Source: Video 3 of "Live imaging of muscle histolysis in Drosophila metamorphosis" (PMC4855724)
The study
The authors film larval abdominal muscles in living Drosophila through metamorphosis, and perturb genes only in muscle (Mef2-GAL4) to find those that influence whether a muscle survives or dies.

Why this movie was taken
It compares a control animal (left; control RNAi, a Chromator shRNA) with one expressing an shRNA against Atrophin, a transcriptional co-repressor (right). Green is MHC-tau-GFP, marking muscle cytoplasm; magenta is histone-mKO, marking muscle nuclei. Dorsal view of the abdomen, anterior to the left. The label DEOM marks a dorsal external oblique muscle; dorsal internal oblique muscles (DIOMs) lie deeper. Frames are maximum projections of confocal stacks taken every 30 min at 25 °C. The printed clock (h:min) runs from -6:30 (prepupa) to +80:30 (pupa), with zero at the onset of head eversion, when rapid movements can blur the image. Scale bars 200 µm.

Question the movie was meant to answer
What happens to the larval abdominal muscles and their nuclei over metamorphosis, and does it differ, in timing or between segments, when Atrophin is silenced?

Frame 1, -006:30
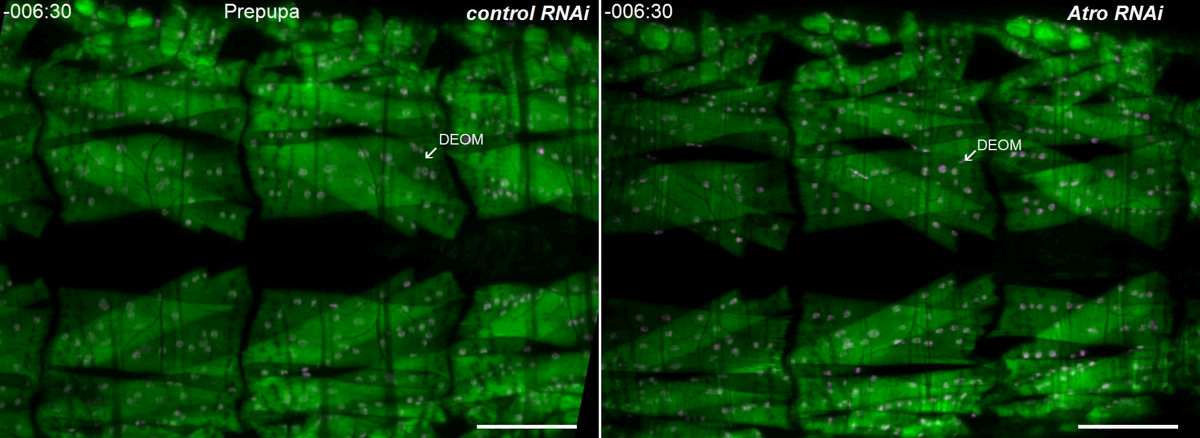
The larval abdominal body wall is still intact in both animals about six and a half hours before head eversion. Each muscle is a single multinucleate fibre, and the fibres of one segment end at the dark segment borders, where larval muscles anchor to epidermal tendon cells. MHC-tau-GFP fills broad, sharp-edged fibres in overlapping layers, with the DEOMs crossing obliquely over the deeper DIOMs; the muscle-free strip between left and right sets is the dorsal midline. Histone-mKO marks rounded, separate nuclei spread along each fibre, many with a dim centre, probably the nucleolus. Thin dark branching lines over the muscles are probably tracheae.

In the larva these fibres drive crawling. From other work, ecdysone signalling then triggers apoptosis of the DEOMs, starting a few hours before head eversion with those nearest the midline (PMC6030163), while the DIOMs survive as temporary adult muscles, thinning, regrowing and finally dying soon after eclosion (PMC4785973). The experiment asks whether Atrophin, a co-repressor, is needed within muscle for those choices or their timing.

The Atrophin-silenced animal has a similar fibre pattern and nuclear spacing, with no obvious fragmentation or detachment in either animal. Silencing has therefore not grossly disrupted larval muscle formation, so later differences can more plausibly be attributed to metamorphosis.

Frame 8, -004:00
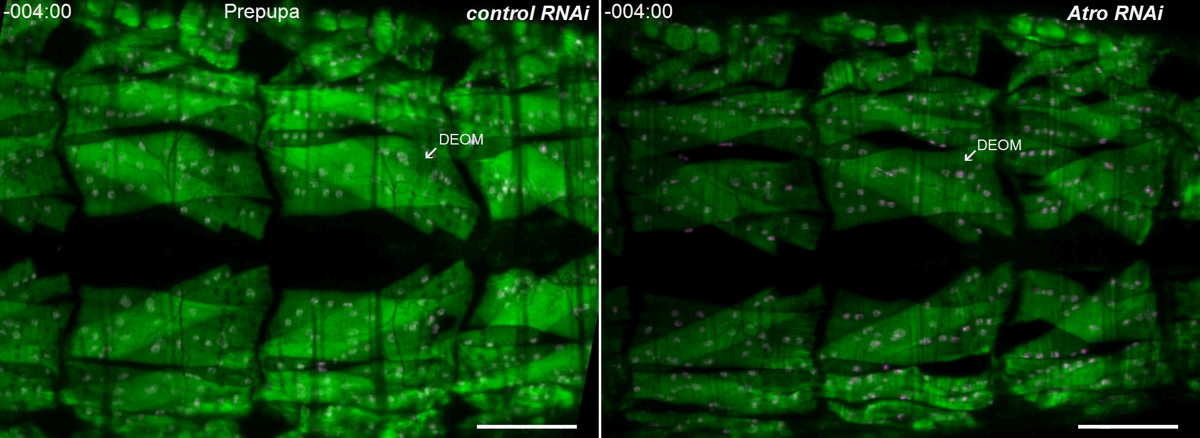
The larval muscles have not begun to break down in either animal: DEOMs and DIOMs remain continuous and sharp-edged, still reach the segment borders, and keep rounded, separate nuclei that show no clumping or shedding.

What changes is body position and, modestly, fibre length. Most segments move posteriorly as blocks, mainly between -4:30 and -4:00, with muscles and nuclei travelling together. In the Atrophin-silenced animal the most posterior visible segment also looks shorter, and some lateral fibres look buckled. In the control, opposing fibre tips come slightly closer across the dorsal midline. These changes probably reflect the prepupa contracting or resettling inside its puparium; in other work the epidermis separates from the larval cuticle at about this stage. The fibres may be actively contracting or passively carried, and half-hour sampling cannot separate these.

MHC-tau-GFP brightens in the control and dims slightly in the silenced animal, but altered depth could explain this, so it is not evidence of different muscle content.

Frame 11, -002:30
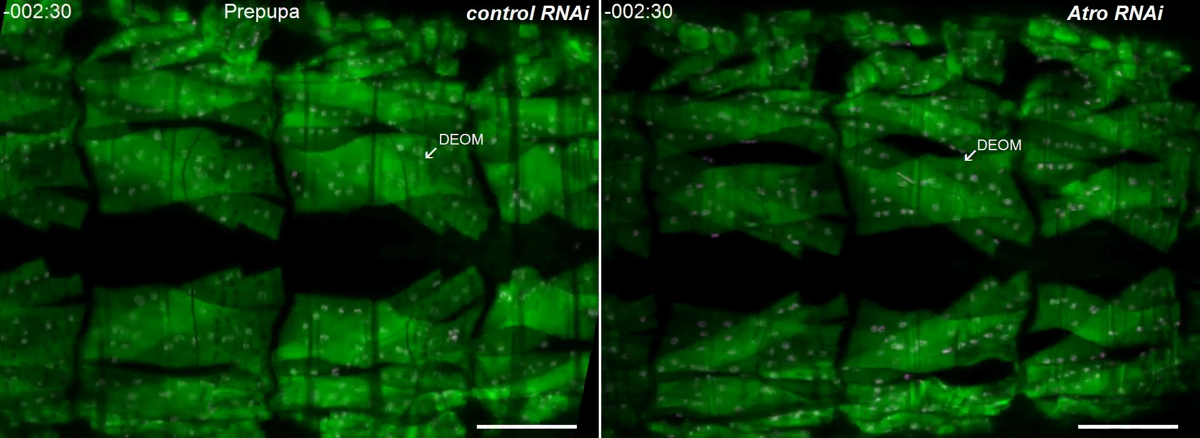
The larval muscles still show no broad sign of histolysis in either animal. DEOMs and DIOMs stay continuous, reach the segment borders, and mostly carry separate, rounded nuclei, although in the control's most posterior visible segment nuclei begin to crowd near the anterior end of a medial fibre.

The body is instead moving in brief steps that match closely in the two animals. Segments shift posteriorly by roughly 20 µm by -3:30 and a further 10 to 15 µm by -3:00, then hold still. At -3:30 the silenced animal's posterior nuclei appear as repeated rows that resolve by -3:00; this is movement during the stack, not nuclear division or fragmentation. In other work, pupal muscles show bouts of uncoordinated twitching for about three hours before pupal ecdysis (PMC8331185), so such contractions probably contribute, although the dorsal fibres could be carried passively. Gaps between some neighbouring fibres widen modestly in the silenced animal, probably as fibres slide or change tension, since their ends remain in place.

Control nuclei look fainter, but a depth change could explain this. The matched movement gives no hint that silencing alters the timetable, and there is no Atrophin effect on survival yet.

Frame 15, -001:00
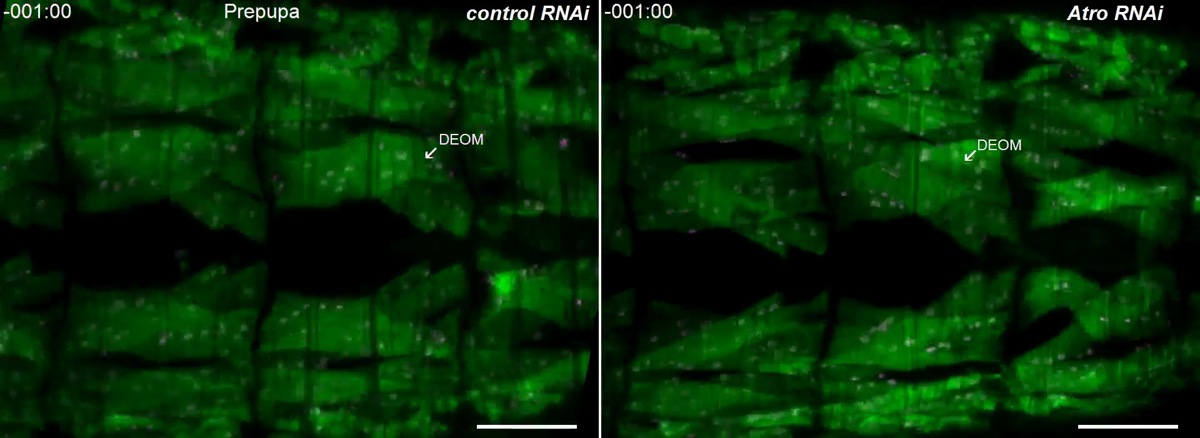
The first local sign of fibre failure appears in the control animal's most posterior visible segment, whereas most fibres elsewhere remain continuous. Beside the dorsal midline, MHC-tau-GFP progressively concentrates into a compact, rounded mass just behind the segment border, with nuclei crowded around it. The opposite medial fibre shrinks to dim, ragged remnants by -1:00. This probably reflects a medial DEOM losing anchorage and balling up as its histolysis begins: in other work DEOMs next to the midline become smaller and rounded about four hours before head eversion and are gone by then (PMC6030163). Local hypercontraction or folding is an alternative.

The Atrophin-silenced animal shows no equivalent rounded mass, but its posterior medial fibres narrow and the gaps beside them widen, perhaps an early stage of the same failure or a change in tension. One posterior control segment cannot establish delayed death after silencing.

Both bodies shift anteriorly by about 25 µm, reversing the earlier drift, the silenced animal by -1:30 and the control mostly in the next half hour, perhaps as contractions build before head eversion. Dimmer, fuzzier nuclei in both animals could reflect motion or depth, so they are not evidence of nuclear breakdown.

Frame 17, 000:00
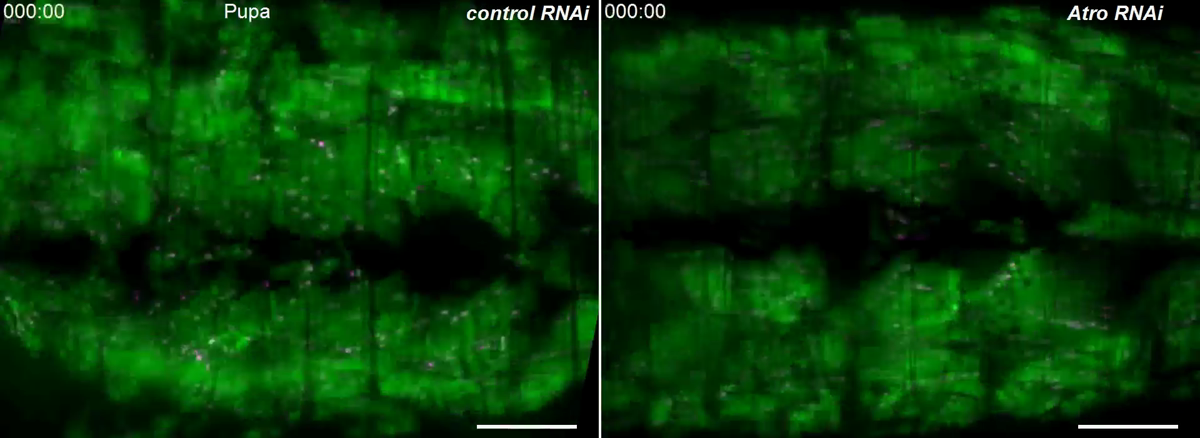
Head eversion begins at 0:00. From other work, abdominal muscles drive it by contracting to raise internal pressure and push the head out. Consistent with that, both bodies shift abruptly, segment borders become hard to follow and the midline gap narrows. Nuclei smear mostly along the body axis in the Atrophin-silenced animal, so muscles moved during the scan. Broad MHC-tau-GFP sheets remain, so most fibres have not been cleared.

By -0:30, medial fibres in the silenced animal's posterior segment have also failed to hold their length: one draws back from the anterior border into a compact, brighter mass, and its opposite partner shortens into a rounded piece. Lost anchorage or hypercontraction could explain this. It weakens the earlier contrast, because posterior fibre failure is not control-specific and lags by perhaps an hour or two at most.

At 0:00, nuclei and dim muscle fragments are scattered in the control's midline, more than in the silenced animal. These may be early debris, but displaced fibre edges or deeper tissue are alternatives until movement stops.

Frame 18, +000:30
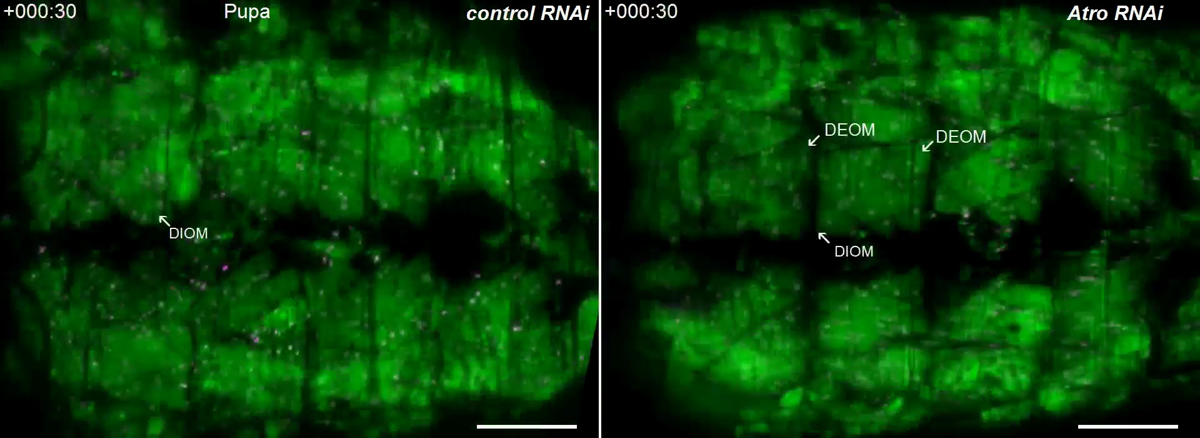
Head eversion has left the abdomen strongly shortened in both animals. Neighbouring segment borders, about 400 µm apart at -0:30, are now only about 220 to 240 µm apart, so each fibre has lost almost half its length and more segments fit in view. In other work control DIOMs shorten about 1.9-fold at this step (PMC4785973), as contraction raises the pressure that everts the head. Segment borders reappear as nearly straight transverse gaps and most nuclei sharpen into dots, although posterior nuclei in the silenced animal still streak along the body axis, so some movement continues. Muscle-free space shows anteriorly, as expected of an abdomen that has drawn back.

Most muscle mass has survived the effort: MHC-tau-GFP still fills broad blocks in each segment, and the silenced animal shortens as much as the control, so its muscles contract well. The labels identify DEOMs and DIOMs in the silenced animal and a DIOM in the control; an unlabelled control DEOM is not evidence of its loss.

Near the midline, the silenced animal has a dim, frayed posterior muscle piece ringed by nuclei, probably a failed fibre coming apart. Nuclei and dim fragments remain along more of the control midline now that motion is reduced, favouring loose muscle remnants over blur. Medial fibre failure therefore occurs in both animals, perhaps more widely in the control.

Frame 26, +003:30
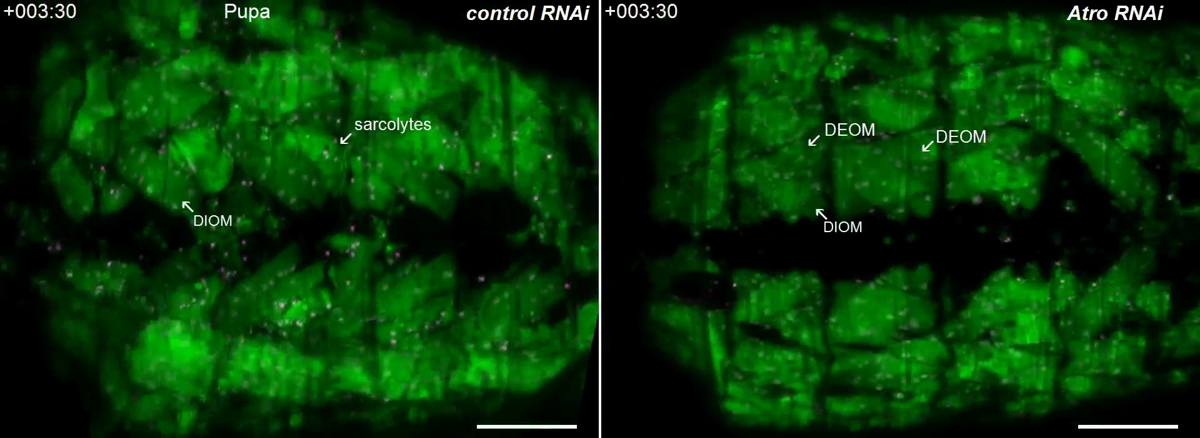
Histolysis of the medial DEOMs is now under way in the control, while many of the same fibres survive in the Atrophin-silenced animal. By +1:00 the label identifies control sarcolytes, nucleus-bearing fragments of dying muscle, and by +3:30 the medial sheet has opened into separate, oblique, tapering fibres, probably deeper DIOMs being uncovered. A few pieces are compact and rounded. Broad muscle still covers lateral regions, which fits other work in which DEOMs near the midline die first and more lateral ones follow up to half a day later (PMC6030163). No clear head-to-tail order is visible. In other work, phagocytic haemocytes break off and carry such debris (PMC12393715); they are unlabelled here.

In the silenced animal, labelled DEOMs in the anterior and middle segments remain as broad blocks reaching their segment borders, with spaced nuclei. The frayed posterior piece breaks up by about +2:00, and by +3:00 a smooth oblique fibre, probably a DIOM, lies bare in the most posterior segment, so silencing has not protected DEOMs there.

This is the first clear difference between the animals, suggesting that Atrophin promotes timely DEOM destruction from within muscle, at least outside the posterior segment. Delay and lasting rescue cannot yet be separated.

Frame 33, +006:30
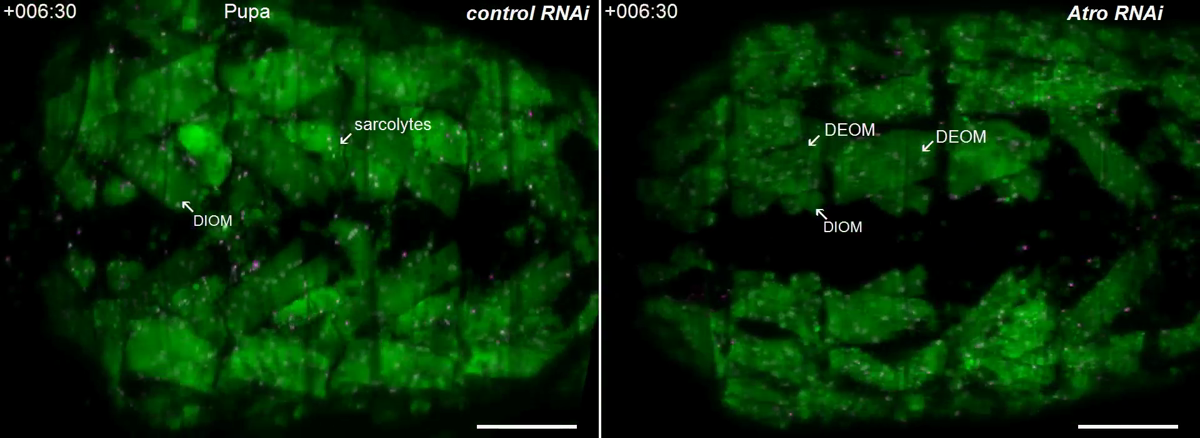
The control continues to dismantle its medial DEOMs, while the Atrophin-silenced DEOMs persist but begin to lose their clean shape. In the control, smooth, oblique fibres, probably DIOMs, stay in place with spaced nuclei, so destruction remains selective; broad lateral muscle is still largely whole. One failed fibre piece near the labelled DIOM is a compact, brighter, rounded mass. Across the midline, another remnant sheds some of the nuclei crowded around it. Nuclei with little MHC-tau-GFP shift between half-hour frames in the midline, as expected of loose sarcolytes carried by fluid or by phagocytic haemocytes, which are unlabelled here.

In the silenced animal, DEOM blocks have fairly straight edges until about +5:00, then become scalloped. Gaps between fibres and at some segment borders widen, and one posterior block narrows at its medial corner. This probably reflects shrinkage or weakening attachment, although tension alone could reshape them. Nuclei mostly stay spaced within the anterior and middle blocks, but posterior and lateral muscle already turns grainy and nucleus-rich by +6:30, so histolysis is starting there. Protection therefore continues longest anteriorly, and the posterior changes lean toward delay rather than permanent rescue.

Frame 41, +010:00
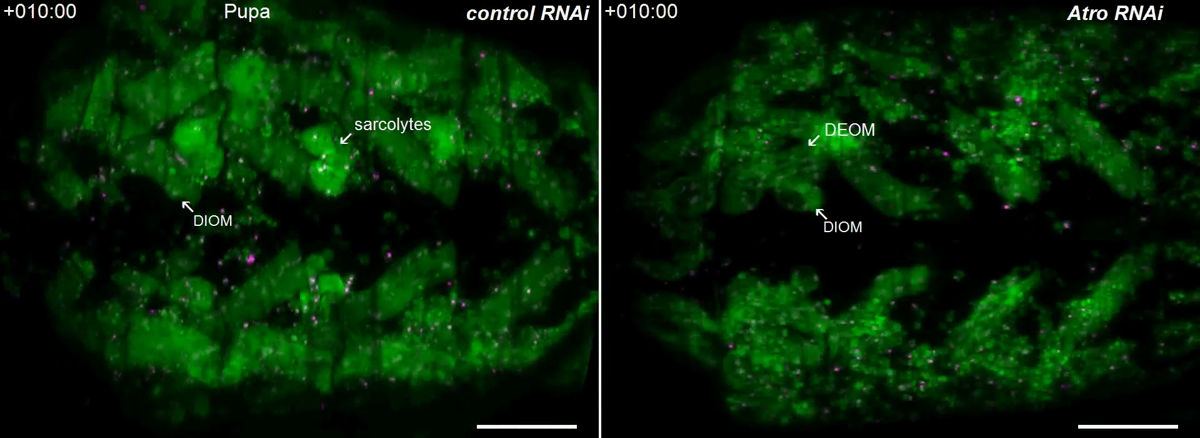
The Atrophin-silenced mid-abdominal DEOMs are now dying, so silencing delayed their histolysis rather than rescuing them. The labelled mid-abdominal DEOM draws back from its borders, rounds into an oval by +8:00, brightens as it compacts at +8:30, leaves a small bright remnant at +9:00 and is gone from its site by +9:30. Loss of anchorage probably comes first, then rapid disintegration. Beneath it, a smooth oblique DIOM is exposed and stays in place with spaced nuclei, so fibre selectivity survives silencing.

Neighbouring blocks turn into grainy, nucleus-bearing pieces, as expected of sarcolytes. Posterior blocks go ahead of anterior ones, and an anterior DEOM is still labelled at +10:00. Together with the posterior fibre that failed before head eversion, this suggests that the protection given by silencing grows from tail to head.

In the control, late remnants round into compact masses with clustered nuclei, while the exposed DIOMs hold their shape. Control sarcolytes were present by +1:00, against shape change at +7:00 to +8:00 in the labelled silenced DEOM, so the delay for mid-abdominal fibres is at least six hours, though from one animal each.

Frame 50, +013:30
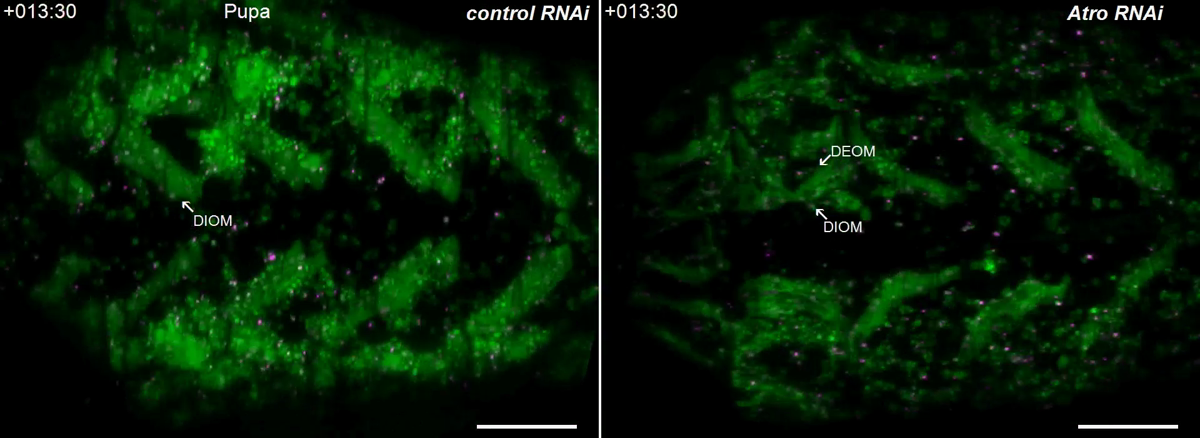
Histolysis now spreads through the remaining broad muscle in both animals, leaving mainly oblique DIOMs. In the control, the labelled sarcolyte mass scatters by +11:00. The rounded mass beside the labelled DIOM holds together until +13:00, then crumbles into grainy pieces by +13:30. Holes open in the broader lateral sheets mostly after +11:30; in other work lateral DEOMs are cleared at about this age (PMC6030163), so this is probably their normal turn rather than a late end to medial histolysis.

In the Atrophin-silenced animal, posterior grainy material disperses by about +11:30. The anterior blocks thin later, but the labelled anterior DEOM does not crumble: by about +12:30 it stands out as a narrower band slanting across the labelled DIOM. Exposed DIOMs elsewhere stay in place with spaced nuclei, and several become narrower, probably early pupal atrophy, although removal of overlying debris could contribute. A beaded fragment near the medial end of a DIOM may be late debris or damage to that fibre. Loose nuclei and fragments shift in the midline, as expected for debris carried by fluid or phagocytes.

Because extensive control muscle also disintegrates after +11:30, silencing has delayed the onset of DEOM death more clearly than the completion of histolysis.

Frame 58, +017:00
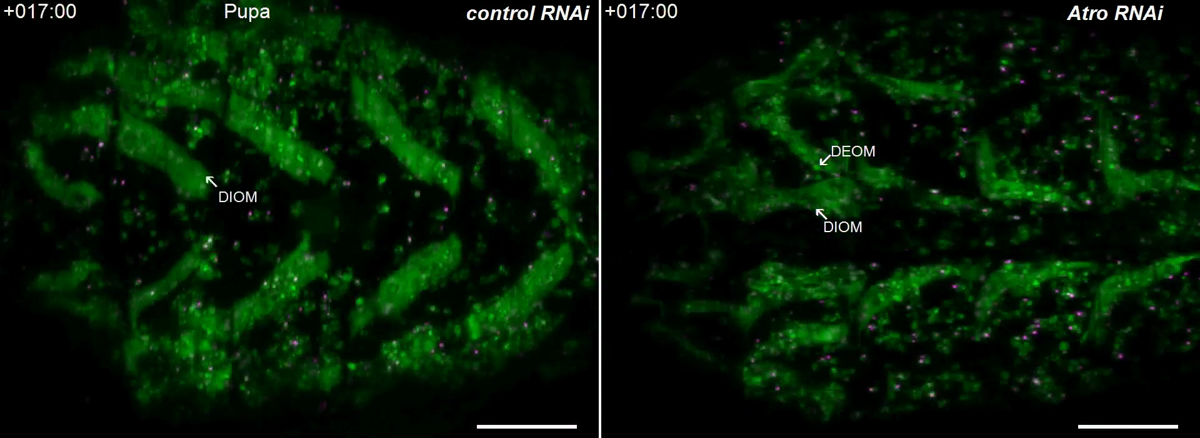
The surviving DIOMs are now changing course as overlying sarcolytes disperse, earlier in the Atrophin-silenced animal than in the control. In the control, grainy material thins, most clearly after about +15:30, and the rounded mass beside the labelled DIOM is gone by about +15:00. This leaves nearly straight, smooth DIOMs spanning their segments. Rounded MHC-tau-GFP bodies scattered between them and across the midline are probably sarcolytes, some perhaps inside unlabelled haemocytes.

In the silenced animal, posterior DIOMs no longer hold a straight course. One curves by about +15:00 and is sharply elbowed by +16:30, with one arm running across the body and the other along the midline. Its neighbour and the opposite fibres bend similarly. This is probably normal remodelling: in other work control DIOMs rotate toward the midline during the first day after head eversion, leaving extensions perpendicular to it and lengthening by about 40% (PMC4785973), and another control animal of this study shows the same elbows at about +17:00 to +21:00. An effect of silencing on timing cannot be told from one animal. Anteriorly, the labelled DEOM persists as a band crossing its DIOM.

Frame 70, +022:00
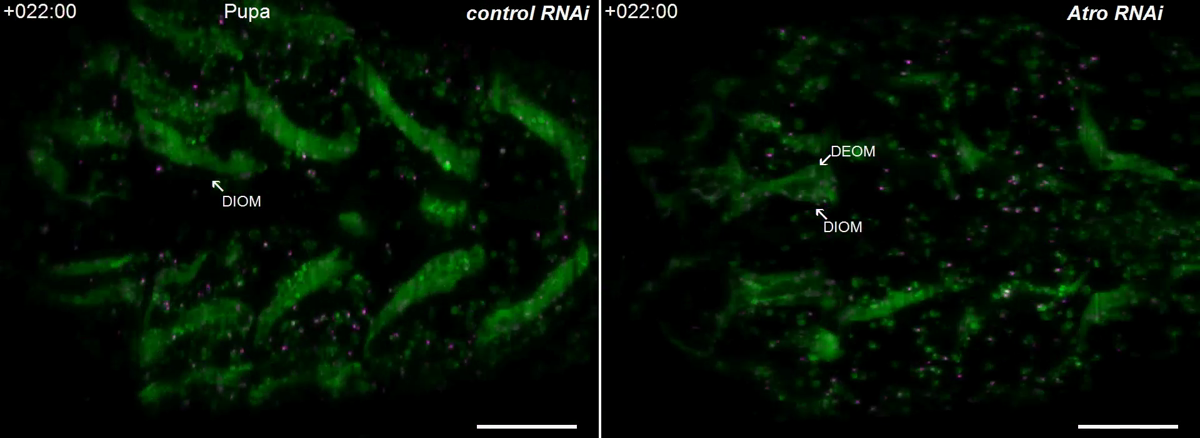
DIOM rotation and thinning continue in both animals, and in the Atrophin-silenced one parts of several fibres drop out of view. The elbowed mid-posterior DIOM loses its midline arm from about +18:30 and shows only its transverse arm by +22:00. Its counterpart narrows to a strand by +21:00, then to separate pieces with nuclei along them. Unlike the dying DEOMs, these fibres do not round up or brighten, and the visible arms hold their place, so atrophy and tilting out of the scanned depth are more likely than histolysis, though death of a part cannot be excluded.

A lateral fibre in the silenced animal does round into a ball by about +19:30, as dying DEOMs did, consistent with late histolysis. An oblique strip lateral to the labels also thins and fades, probably a more lateral DIOM; the labelled DEOM itself stays continuous across its DIOM.

Control DIOMs narrow modestly and debris keeps thinning. Two bow by +22:00, as the silenced animal's did some six hours earlier. Compact masses that come into view in the control midline after about +20:30 are probably rounded muscle remnants, though deeper tissue is possible.

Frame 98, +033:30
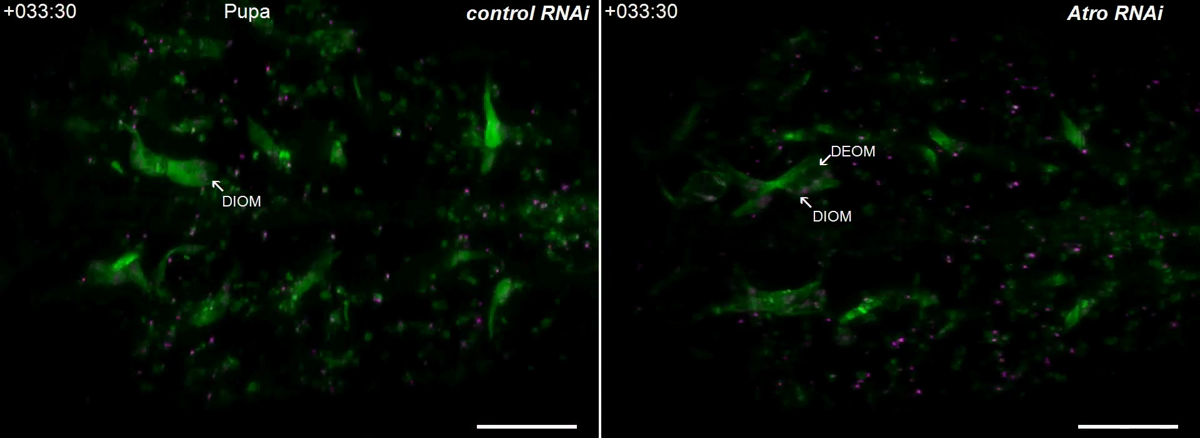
Control DIOMs now elbow, thin and become hard to follow end to end, as those of the Atrophin-silenced animal did earlier. By +25:30 several have a transverse arm and an arm along the midline, the form reported for normal rotation. One mid-posterior DIOM then loses its middle, a second is left as separate pieces after +28:00, and a third draws out into a thread and turns patchy between +30:30 and +33:30. Some pieces carry grains and clustered nuclei, so local death is possible. Yet whole-field MHC-tau-GFP falls by about 40% in the single half hour after +30:30, debris included, which favours a change of depth for much of this, on top of atrophy. Another control animal of the study likewise has mid-abdominal DIOMs that dwindle to threads at this age. The labelled DIOM stays continuous.

One true loss is clear: a rounded mass about 90 µm wide drifts in the control midline, then fades and disappears between +24:30 and +26:00, leaving at most scattered nuclei, probably a detached muscle remnant lysing.

In the silenced animal, debris thins, probably through phagocytosis, while part of it gathers over the posterior midline. The labelled anterior DEOM persists, narrower and crossing its DIOM by +33:30, and a similar doubled fibre lies opposite. Most DEOMs died late, but at least this one is spared so far, so segment position seems to matter.

